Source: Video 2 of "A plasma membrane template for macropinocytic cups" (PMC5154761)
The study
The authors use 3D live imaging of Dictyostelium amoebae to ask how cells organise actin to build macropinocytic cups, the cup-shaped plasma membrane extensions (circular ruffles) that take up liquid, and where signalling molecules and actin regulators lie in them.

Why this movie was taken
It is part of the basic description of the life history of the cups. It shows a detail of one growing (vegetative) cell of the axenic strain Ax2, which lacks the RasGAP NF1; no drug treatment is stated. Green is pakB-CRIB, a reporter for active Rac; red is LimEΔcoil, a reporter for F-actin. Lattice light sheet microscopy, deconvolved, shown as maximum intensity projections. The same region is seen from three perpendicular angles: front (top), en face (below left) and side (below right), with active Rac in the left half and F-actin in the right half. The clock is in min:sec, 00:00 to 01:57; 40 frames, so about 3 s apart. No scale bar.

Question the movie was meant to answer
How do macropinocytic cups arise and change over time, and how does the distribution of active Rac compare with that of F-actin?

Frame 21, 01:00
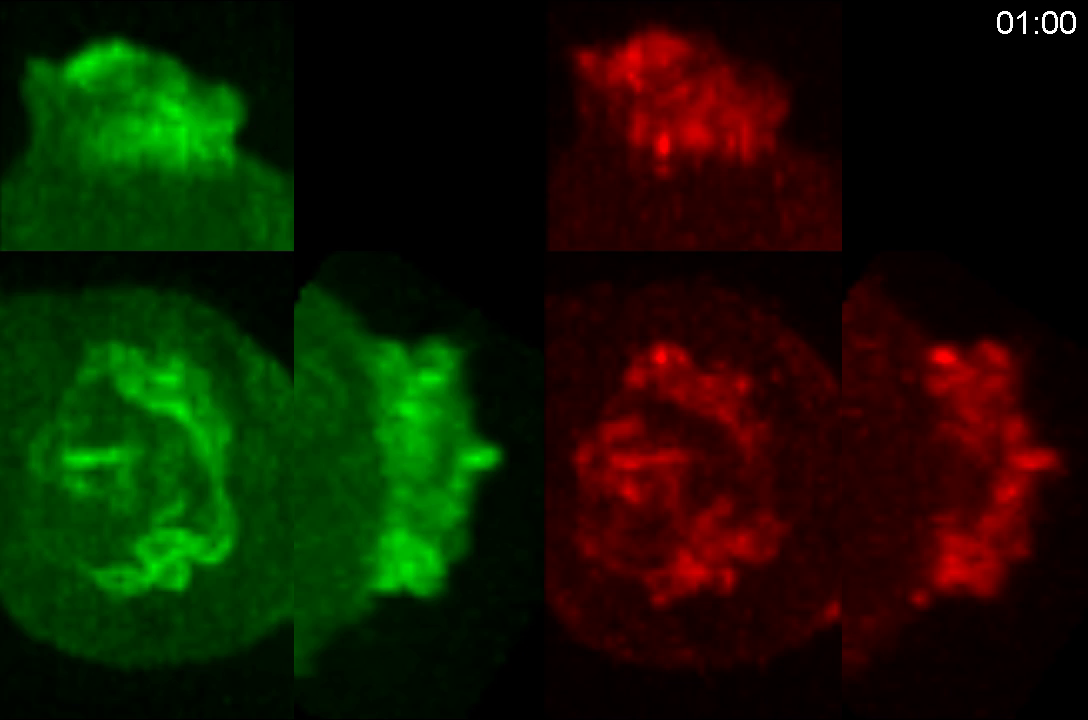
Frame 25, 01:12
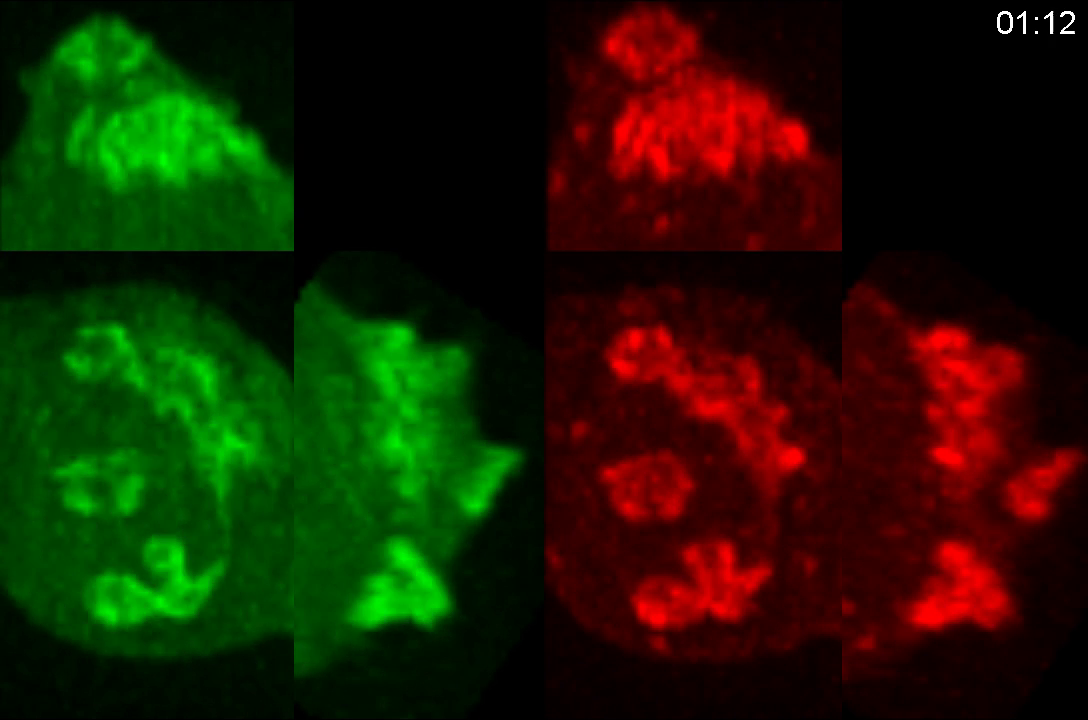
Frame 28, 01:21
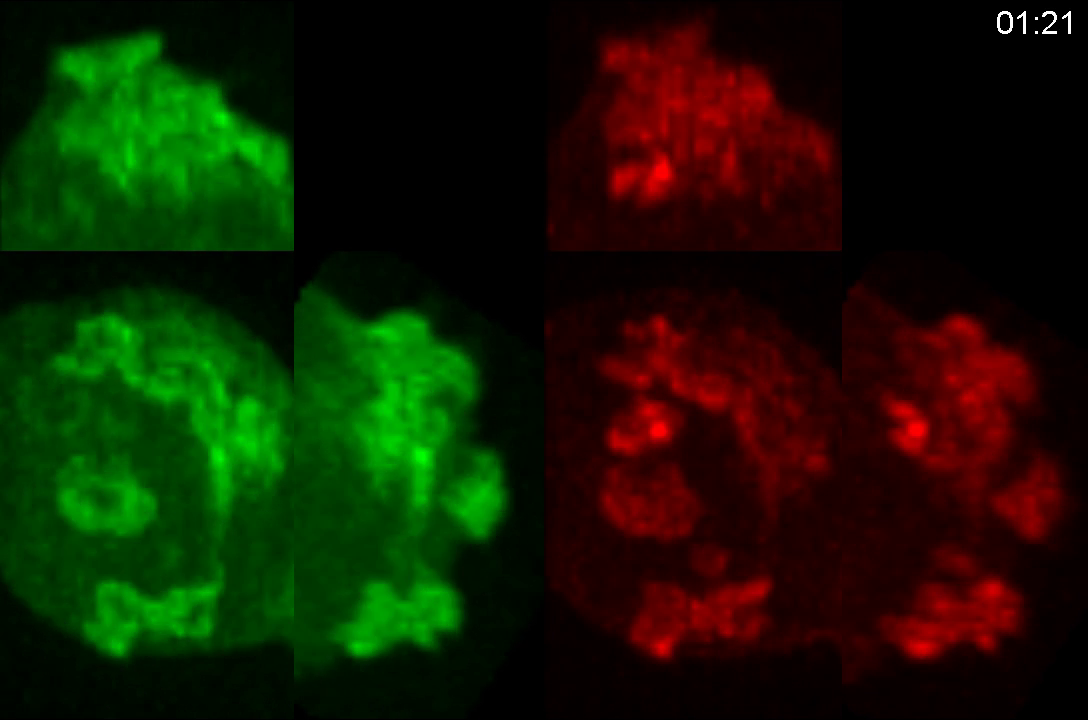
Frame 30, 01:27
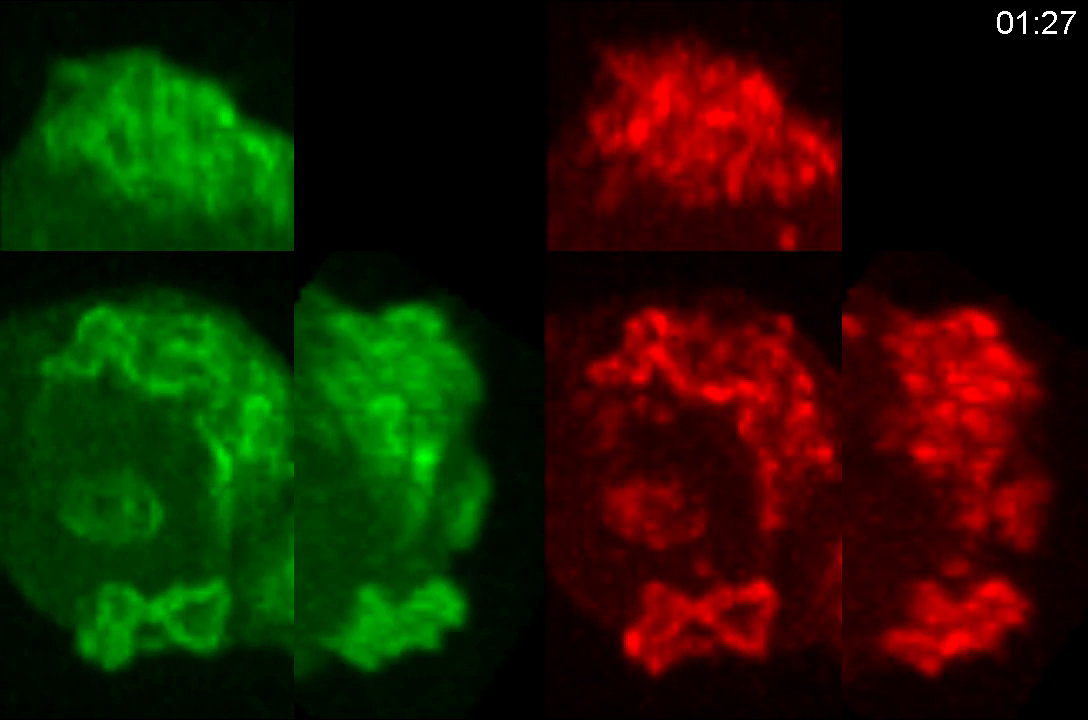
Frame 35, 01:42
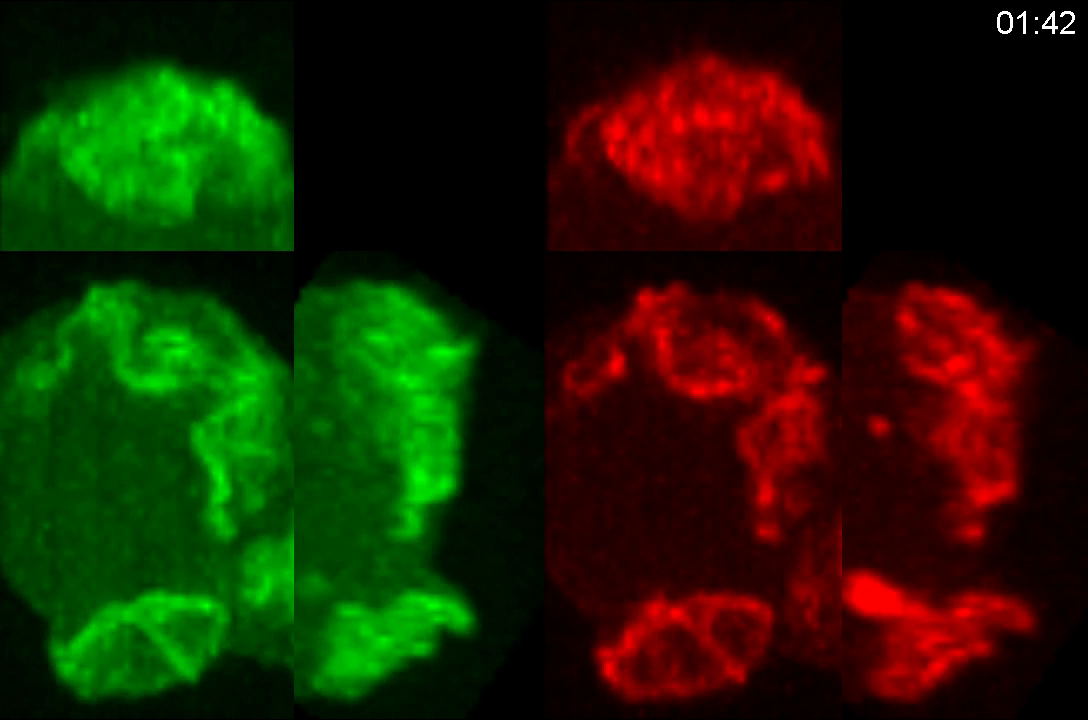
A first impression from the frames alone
The cup floor turns inside out: a hollow cup becomes an outward bulge carrying an active fragment at its tip. Seen: the mouth is still a broad basin at 00:54. From about 01:03 diffuse pakB-CRIB (cytoplasm) fills the space where the cup was hollow, and the cell outline becomes a cone with the central Rac- and actin-rich fragment at its peak. Both reporters are low on the surface between the fragments. The bulge flattens as this fragment loses pakB-CRIB (about 01:30) and F-actin (about 01:36). Known: cups are normally described as closing or retracting. Inference: once the floor loses its actin, cell pressure may push the weakened membrane outward, much like a bleb. Alternatively, the fragment's own actin may pull or push the bulge out. Eversion would be a third fate for a cup and would expel its fluid.

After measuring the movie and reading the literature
A splitting feeding cup becomes an outward cone
In one amoeba, as a large drinking cup broke into pieces, one actin-rich piece rose on a cone of cytoplasm for about half a minute and sank back; this fits an actin-driven failure of the cup better than a pressure-driven turning inside out, but the cup floor itself cannot be seen.

Macropinocytic cups in Dictyostelium are membrane hollows walled by actin. In Video 2 one large cup breaks up after about 00:54. The first reader saw its floor turn inside out and proposed a bleb-like push. The deciding test, tracing the floor, cannot be run: these are maximum projections, and the walls hide the hollow. All that follows is one cup in one cell.

The shape change is partly real. The side-view peak climbs from 187 px at 00:54 to 227 px by 01:09, about 1 um, then drops to 181 px by 01:36; the front view agrees and the left shoulder does not follow. Between the fragments, strong reporter signal falls to the level and texture of ordinary cytoplasm. So an active fragment sits on a cone of cytoplasm for about half a minute.

Several measurements go against the first account. Flattening starts at 01:15 with Rac and F-actin intact, and two thirds of the drop precedes Rac loss. Away from the cone the surface never exceeds its 00:54 height: 177 px, then 143 and 131, with one rebound to 173. What is seen is a peak among sinking surroundings. A raised wall or septum beside a hollow remains possible, because the fragment begins as a bar reaching in from the left rim.

A bleb is unlikely. The rising tip always carries F-actin and active Rac, moves at about 0.06 um/s, and its side flank is near straight until 01:12; Dictyostelium blebs are actin-free and expand in under 0.1 s. Flanks measured convex later, partly because the fragment tilts. The simpler account is a daughter ruffle lifted by its own actin while the parent cup regresses, and then failing. Rac goes before F-actin, matching the order in failed cups. The lifting mechanism is inferred, not tested.

None of four other movies (0 of 4) repeats the fragmenting cup with a cone. Video 4 shows a failing cup that becomes a blunt cone and flattens. Video 3 shows a cone at a bright upper line, so contact is a minor rival; no such line is visible in Video 2. Video 5 shows true closure, which looks different. Video 1 shows no cone.

The source paper reports abortive fragmentation and regression and arrows this fragment as a daughter cup, but Fig 1B gives only the face-on view and stops before it dies. Cup failure and splitting are known. What is left as new is the outward cone, seen once. A membrane marker with a fluid dye in full 3D would settle it.

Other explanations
1. Bleb-like, pressure-driven eversion of the floor (about 8%). For: the gap is low in both reporters and filled with cytoplasm; some flank convexity after frame 24. Against: the tip is never actin-free; the rise takes 15 s, whereas Dictyostelium blebs expand in under 0.1 s (PMC5532237) and are actin-free (source paper); gap outlines fall overall.
2. A raised side wall or septum with the floor still concave beside it (about 17%). For: at frame 20 the fragment is a bar running inward from the left rim, with a left horn to about frame 24; projections give only maximum height. Against: body-like cytoplasm in the gap in two perpendicular views by frame 25; the fragment lies over the former mouth en face at frames 25-28.
3. Contact with something above draws the tip out (about 4%). For: in Video 3 a cone with an actin-rich tip forms where the cell meets a bright upper line and relaxes later. Against: no such line is visible in Video 2, though the tip comes near the panel edge (234 of 250 px).
4. Lip closure with a vesicle hidden beneath (about 4%). Against: in Video 5 the rim narrows to a solid disc; here fragments spread apart. A hidden vesicle cannot be excluded.
5. Display artefact or drift (about 2%). Normalised heights agree in two views and the left shoulder does not follow the 40-px rise.

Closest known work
Nearest: PMC7614961 (opened, passages). Cups can fail; most often the PIP3 domain fades, then F-actin, or closure aborts. Same order of loss. Left as new: the outward cone under one surviving fragment during splitting, seen once.
PMC5154761 (source; opened, passages): same event, reports splitting, abortive fragmentation and regression, not the cone or the fragment's death.
PMC8560551 (opened, passages): simulated patches fragment on a deforming membrane, with protrusive force in the inner territory appearing late around split patches; fragmented cups can fail to close. No floor eversion in the passages seen.
PMC7616836 (opened, passage): cups split, fuse and fade away.
PMC3022777 (opened, passages): phagocytic cups retract and release particles as actin disassembles; a solid particle, not fluid.
PMC5532237 (opened, passages): blebs favour concave regions, a precedent for the pressure idea, but far faster.

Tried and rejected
Direct reading of cup depth: abandoned, bright walls saturate the projection. Flank-shape test for a round bleb: side flank straight or slightly concave to frame 25, then +8.6 to +16.5 px (frames 26-28); front flank +4.6 and +4.1 at frames 24-25 and +12 to +24 px at frames 26-29. The later values coincide with the fragment entering the stretch, so the test speaks only for the rise and is not fully clean. The side-view shoulder was unusable as a reference (near 0 until frame 29, cell leaves the crop), so the left front shoulder was used. Video 4: late tip signals (frames 73-81) are small actin spots, not a cup. Further test run after the first submission: Videos 1 and 3 sampled more densely at the most likely stretches. Video 1 frames 94-139: cups fade or leave smooth surface, no central cone. Video 3 frames 50-124: a cone, but at a bright upper line, which added a rival. Other stretches of Videos 1 and 3 were seen only at wide spacing.

